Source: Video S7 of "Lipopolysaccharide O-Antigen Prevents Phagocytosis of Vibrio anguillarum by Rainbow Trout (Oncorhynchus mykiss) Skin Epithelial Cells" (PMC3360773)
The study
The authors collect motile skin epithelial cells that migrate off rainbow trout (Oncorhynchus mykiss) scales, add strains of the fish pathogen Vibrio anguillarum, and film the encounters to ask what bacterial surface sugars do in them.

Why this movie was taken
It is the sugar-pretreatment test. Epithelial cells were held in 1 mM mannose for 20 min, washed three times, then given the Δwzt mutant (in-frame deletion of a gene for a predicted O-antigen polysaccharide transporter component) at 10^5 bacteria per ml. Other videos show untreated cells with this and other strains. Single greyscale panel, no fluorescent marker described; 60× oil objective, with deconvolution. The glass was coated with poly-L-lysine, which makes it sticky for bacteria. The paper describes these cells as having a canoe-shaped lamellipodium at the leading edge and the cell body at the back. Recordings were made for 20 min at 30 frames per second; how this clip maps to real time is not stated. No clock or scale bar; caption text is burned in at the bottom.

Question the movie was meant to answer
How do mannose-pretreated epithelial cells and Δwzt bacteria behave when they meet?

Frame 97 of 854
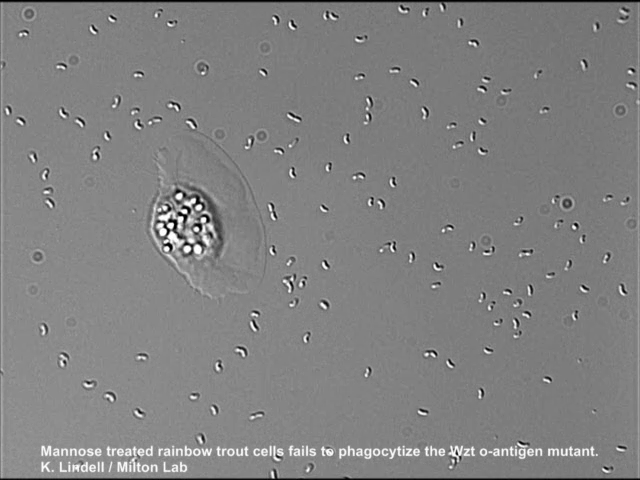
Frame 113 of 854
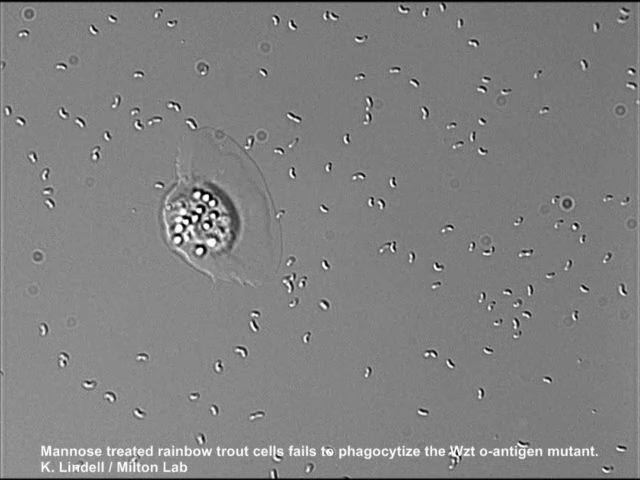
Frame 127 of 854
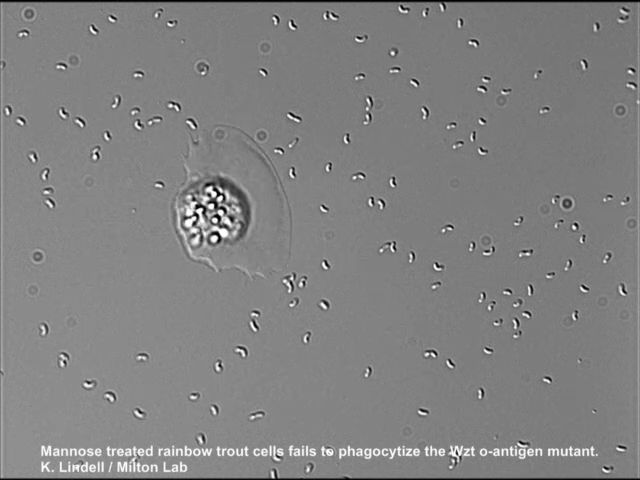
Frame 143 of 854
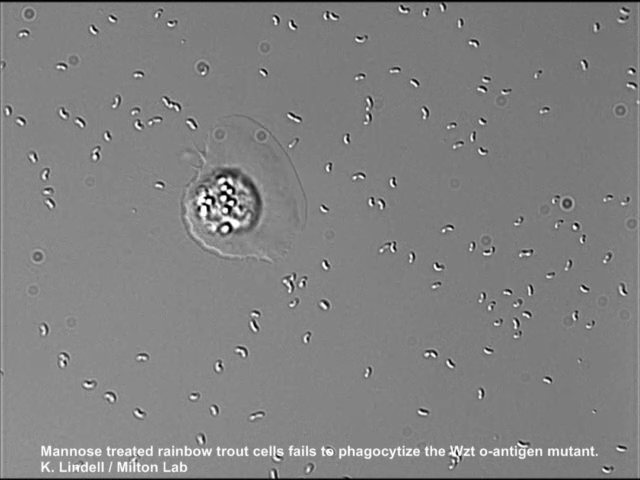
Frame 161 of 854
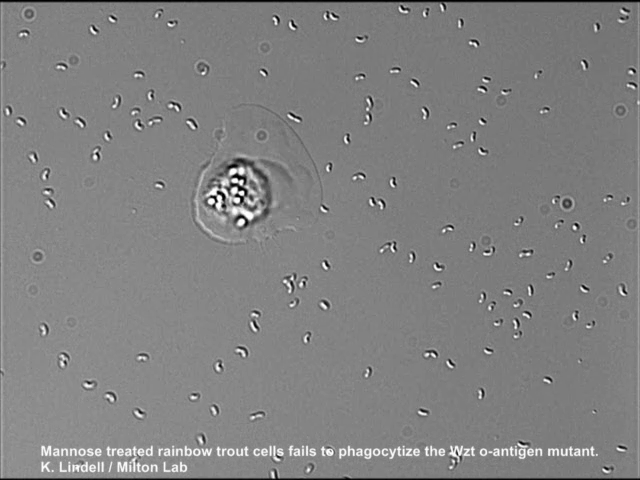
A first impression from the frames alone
Rods appear on the glass just as the rear margin uncovers it. Seen: a rod sits just behind the rear at frame 113, on a spot that the rear margin touched or covered at 97. It then stays for the rest of the clip. A second rod appears beside the rear margin at 753, on a spot under the body at 705 and at or near the margin at 729. The swept track gains very few other rods, so two arrivals this close in place and time to the withdrawing margin are notable. Inference: a few rods may pass beneath the cell, or even through it, and be left behind. If so, loss at the front would not always be release into the medium. Chance settling, a flow behind the body, or freshly exposed sticky glass could also explain it. The earlier notes favoured settling because the glass looked bare just before.

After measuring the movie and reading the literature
Bacteria land on bare glass behind crawling cell
Two bacteria that seemed to be left behind by a crawling fish skin cell appeared abruptly on glass that was already bare, which fits swimming bacteria landing there better than bacteria passing under or through the cell.

No test could show the two rods arriving: every second frame was kept, and neither rod (0 of 2) was caught in flight. A test of whether rods lost at the front supply such arrivals came out against it, or at least unsupported (P=0.22).

The first reader saw two bacteria appear behind a crawling trout skin cell and asked whether they had passed beneath or through it. Both rods are real and permanent. The timing differs from the description. At the first site the rear margin crosses the spot at about frames 93-97, the glass is bare through 111, and a sharp rod is there at 113, with the margin 13-17 px away. At the second the spot is at background at 751, with the margin ridge about 10 px off and its halo about 4 px off; a rod is there at 753.

One rod in the wild-type movie S1 shows what passing beneath looks like. It stays visible under lamella and body, straddles the margin and emerges unmoved, as the paper says can happen. A template test detects it through its passage; the same test finds no such rod at either site (2 of 2) beforehand. A rod dragged along and freed between kept frames is not excluded, least of all at the second site. Material is left at the rear in S3, tied to a fibre, and small specks in S6; neither resembles these rods.

Landing does occur here. Of eight lasting arrivals in the field, six are away from the rear, and two of the eight have a blurred streak nearby one kept frame earlier. In S6, with every frame kept, two swimmers are followed until they stick. The glass was sticky and the bacteria highly motile.

Against plain chance, two of eight landings fall within about 15 px of the cell, nominally more than uniform settling predicts, but that zone was chosen afterwards and the pattern repeats in none of three other movies.

Figure 5 shows that about 8% of mannose-treated cells still contain this mutant after 3 h, so rare uptake exists, but it does not bear on exit.

For these two rods, then, passage under or through the cell is not supported, and landing from the medium is about 85% likely. Cause and origin are untested. Release by swimming is in the source paper and landing by vibrios is known; only the location of two landings is left as new. Full-rate, three-dimensional imaging of labelled bacteria would settle their origin.

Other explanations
1. Rod passed beneath the cell and was uncovered. For: it happens in S1 (1 rod) and the paper says so. Against: 0 of 2 sites shows a stationary rod beforehand. A rod dragged along and freed at the edge is not covered by that test, though the margin ridge is already 10-13 px off one kept frame before. About 6%, mostly site 2.

2. Rod passed through the cell or was expelled. For: fibre-linked material is left at the rear in S3 (288-330), small specks in S6 (285-289). Against: no fibre and no object crossing the margin in kept frames at 2 of 2 sites. About 4%.

3. Flow behind the body, or fresh sticky glass, favours landing near the rear. A version of landing. For: 2 of 8 near the margin. Against: chosen afterwards, n=2, not repeated in S1, S3 or S6. About 15%, within the 85%.

4. Chance landing with no influence of the cell. Within the 85%, about 35%. Against: the nominal near-margin excess.

5. Artefact. Drift (about 4 px by frame 801) was corrected and frames do not repeat. About 2%. The remaining few per cent are left undecided.

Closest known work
Nearest: PMC3360773 (passages and Figures 1, 4, 5 opened). Same cells and bacteria; displaced bacteria swim away, cells pass over rods. Differs: does not describe landings behind the cell.

PMC8282333 (passages opened): Vibrio cholerae landing as running, lingering, attaching. Same: swimming vibrios attach to a surface. Differs: species, viscous medium, no crawling cell.

PMC5155295 (passages opened): Pseudomonas swimming near host cells and glass. Differs: no landing behind a migrating cell.

PMC12462119 (passages opened): salmon keratocytes and bacteria. Differs: gene expression.

PMC7096442 (abstract in search only): V. cholerae roaming and attachment.

Left as new: only the location of two landings close behind a rear margin, with no demonstrated cause.

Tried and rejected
- Simple before/after texture change: swamped by the moving cell. Replaced by a stationarity detector and by-eye montage, which rejected dust rings, specks, rods that only turned, and cell edge.
- Same kind of detector in other movies: 19 candidates in S1, 1 in S3, 6 in S6. Many are rods wobbling, dust or cell parts; only 2 S6 candidates are clear landings followed through. S1 candidates were not all adjudicated.
- Loss-then-arrival timing: P 0.59, 0.32, 0.22, 0.16 at windows of 4, 6, 10, 16 frames. Automated loss times are imprecise at the front: a doublet that separates at 111 by eye was last matched at 101. Only five arrivals (113, 131, 543, 743, 753) entered; 143 was recognised later and not tested.
- Difference images for a rod in flight: none to site 1, faint streak at 749.
- Near-margin enrichment: small nominal P but post hoc.

